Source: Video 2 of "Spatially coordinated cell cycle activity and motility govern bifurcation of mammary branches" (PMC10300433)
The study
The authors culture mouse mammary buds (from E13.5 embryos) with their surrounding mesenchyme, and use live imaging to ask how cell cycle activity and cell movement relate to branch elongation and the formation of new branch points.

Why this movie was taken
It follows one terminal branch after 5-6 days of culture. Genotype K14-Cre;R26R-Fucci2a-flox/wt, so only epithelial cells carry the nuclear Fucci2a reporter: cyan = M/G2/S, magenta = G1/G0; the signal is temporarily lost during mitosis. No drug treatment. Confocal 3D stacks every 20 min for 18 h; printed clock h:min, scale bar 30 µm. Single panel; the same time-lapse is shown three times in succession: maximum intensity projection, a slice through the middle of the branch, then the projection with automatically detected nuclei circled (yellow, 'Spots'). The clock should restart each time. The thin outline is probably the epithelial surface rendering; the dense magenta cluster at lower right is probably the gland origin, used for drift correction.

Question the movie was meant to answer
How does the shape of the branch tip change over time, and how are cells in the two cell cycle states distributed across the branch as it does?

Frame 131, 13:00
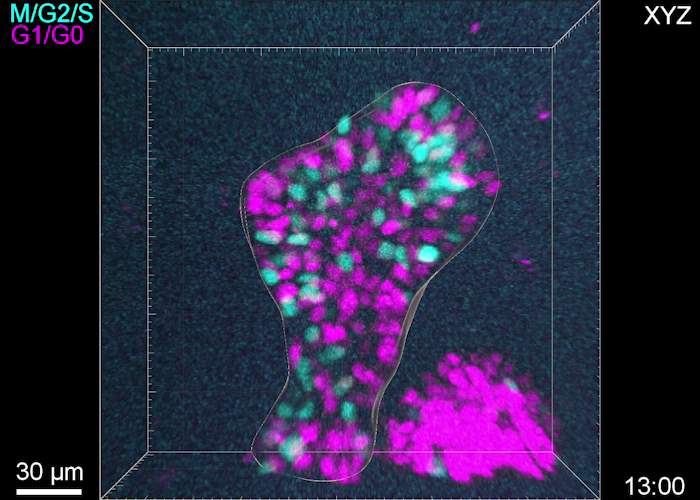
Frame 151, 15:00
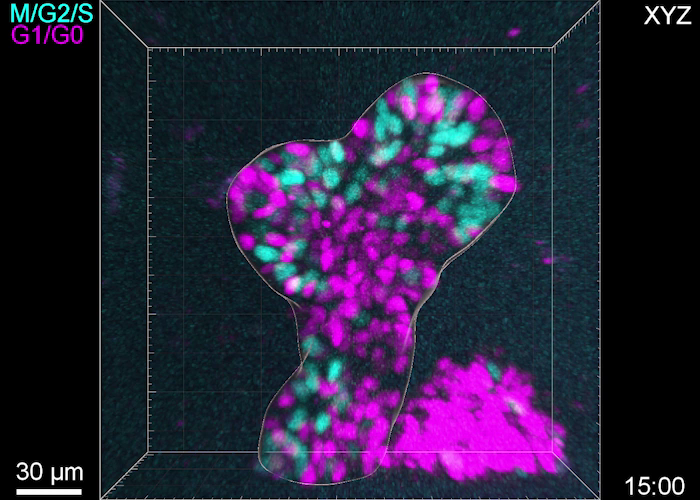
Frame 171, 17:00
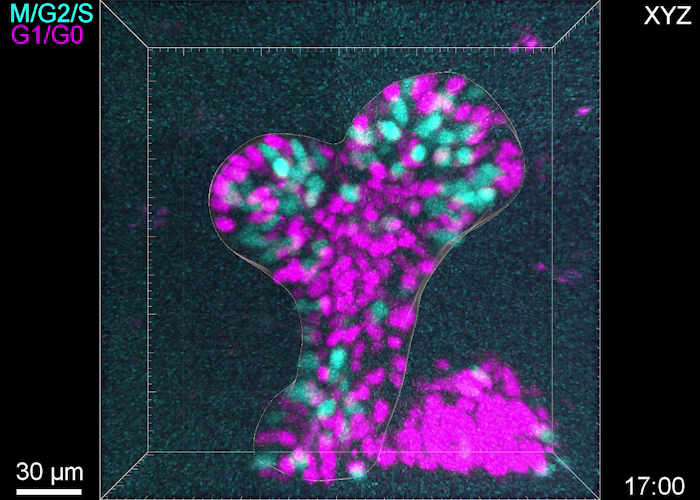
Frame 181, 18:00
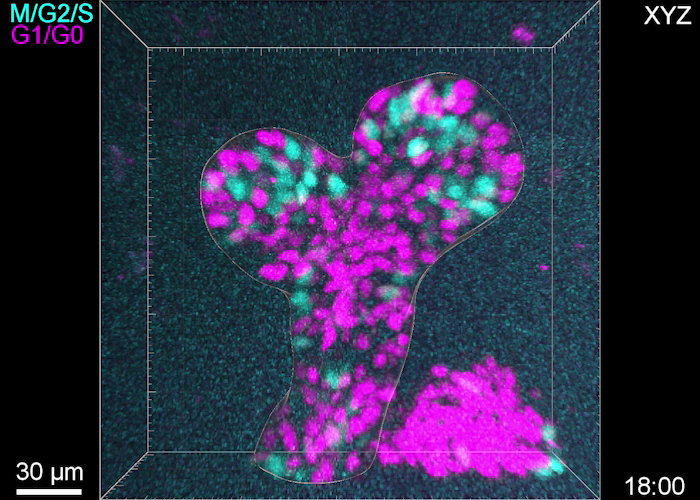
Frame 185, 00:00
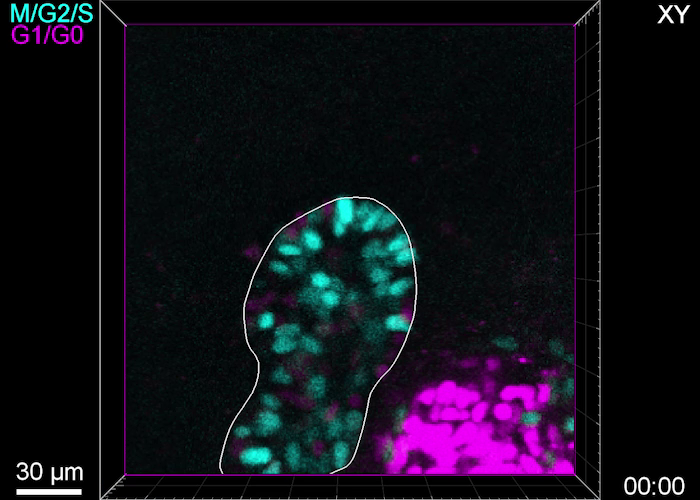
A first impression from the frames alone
The cleft sinks in two bouts separated by a pause of about 2.5 h. Seen: the floor sinks about 6 µm around 13:00-14:20, nearly holds until about 17:00, then retreats about 6-8 µm within the last hour. The slice and the circled replay show the same timing, but both come from the same data. During the pause the lobes keep spreading, so lobe growth alone would not give this rhythm. Inference: episodic basal contraction, intermittent matrix restraint, or rearrangement released in steps. S/G2/M share beside the notch falls only in the second bout, so the two bouts may differ in mechanism.

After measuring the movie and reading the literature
Stop-and-go cleft may be a tracing-plane effect
In one mammary branch the notch between two new tips seems to sink, wait and sink again, but near the end of the wait a deeper edge of the same hand-drawn notch shows at another depth, so the pause may come from the viewing plane and not from the tissue stopping.

What could not be tested comes first: the movie gives one branch, one slice plane and a projection. Depth in every plane, and any membrane, matrix or myosin signal, are missing, so the cause is untested.

When a mammary tip splits, a notch forms between two lobes. The first reader saw its floor sink, hold, and sink again. For the drawn outline this is right in this 1 branch: 7 µm between 13:00 and 14:20, 1.4 µm up to 17:00, then 8.4 µm in an hour. Two details weaken it. The outline had risen 9 px in the hour before the first bout. And depth below the line joining the lobes keeps growing until 15:40, because the lobes advance; it is flat for 80 min, not 2.5 h. With tracing noise near 1 µm a straight ramp fits poorly; with 2 µm it is not excluded for the flat stretch.

The outline is not a direct signal. The authors drew it by hand around nuclei every second or third slice. In the projection the same surface shows a second rim, 10-13 µm deeper than the silhouette, at 16:20 and 16:40. This is 2 of 9 hold time points; 16:00 is weak and 6 are no better than control regions. Perspective is too small to produce it. Fixed tips in Fig. 4B,C show clefts as grooves on the upper and lower faces, so depth depends on the plane. In the last hour the nuclei under the notch drift slightly up while the outline comes down.

Several measurements go against my reading. No deeper rim is detectable in the first 80 min of the hold. The loosely closed nuclear envelope follows the outline through 17:00. The flat start in V6 could be a hold. The rim could be a tracing slip at two time points. Separately, noise and background jump at 17:00 with a sideways shift, just when the second bout begins.

V6, the only other testable movie, deepens steadily at about 2.4 µm/h after its flat start, without a burst (0 of 1). The paper's mean over 10 bifurcations is a near-straight ramp (Fig. 2F), which would hide unsynchronised steps.

The S/G2/M share beside the notch falls from 0.74 to 0.35 between 16:40 and 18:00 in the slice, but reduced cycling at branch points is the paper's own result (Fig. 2J,K).

I think a plane-dependent tracing effect is most likely (about 55%), with tracing error (15%) or tilt and acquisition change (10%) behind it. A true hold, like salivary cleft stabilisation (PMC3836695), stays at about 20%, and about 15% for the fuller version that ties release to the loss of cycling cells. Measuring the floor in every plane of the original stack would decide.

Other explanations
1. True pause, then release of ingression (about 20%). For: larger than independent outline noise of about 1 µm; nuclear envelope agrees with the outline; V6 also starts flat. Against: deeper rim late in the hold; V6 has no burst; chord depth still rises until 15:40. Contraction as the cause is untested here; in fixed tips pMLC is lower in the branch point than in the tips (Fig. 4I, 9 branches), though blebbistatin reduces new tips (Fig. 4K), which keeps contractility in general possible.
2. Smooth or accelerating ingression plus correlated tracing error (about 15%). For: 2 µm noise gives a flat stretch in 23% of ramps. Against: the last hour is fast even then (P about 0.04).
3. Tilt, focus or acquisition change (about 10%). At 17:00, when the second bout starts, projection background green goes from 31 to 49 and its sd from 6 to 12, slice noise 3.7 to 6.7, tissue shifts sideways by 3-5 px, and the frame difference peaks. Chord depth removes translation but not tilt or z shift. Against: floor keeps descending at 17:20-18:00, after the change.
Lobe growth alone explains the depth rise 14:20-15:40 (apex 85.5 to 74.5 px), not the last hour.

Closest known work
Nearest opened: PMC10300433 (source): same movies and depth measure, averaged ramp; no single-branch pause. PMC3836695 (opened, keyword passages): salivary clefts pass through initiation, stabilisation, progression, termination, with a presumed checkpoint; depths from first and last frames only. A real hold would be a mammary case of that, and only its timing in one branch would be new. PMC10112963 (opened, keyword passages): mammary organoids elongate, flatten, cleft, with slower cells in the cleft; no stop-and-go floor depth in the passages found. PMC5954160 (title and abstract opening only): salivary clefts by buckling.

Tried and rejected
Stalk and origin phase correlation not used: includes real cell flow and box edges. V6 track-rendering segmentation failed, replaced by nuclear envelope, valid only after about 21:20. My first claim that the rim deepens through the pause was narrowed: the arc test supports only 16:20 and 16:40, and by-eye rims at 17:20 and 17:40 were not picked out by it. Tight nuclear closing with a high threshold jumps erratically. Five searches found no paper describing this rhythm in mammary gland.

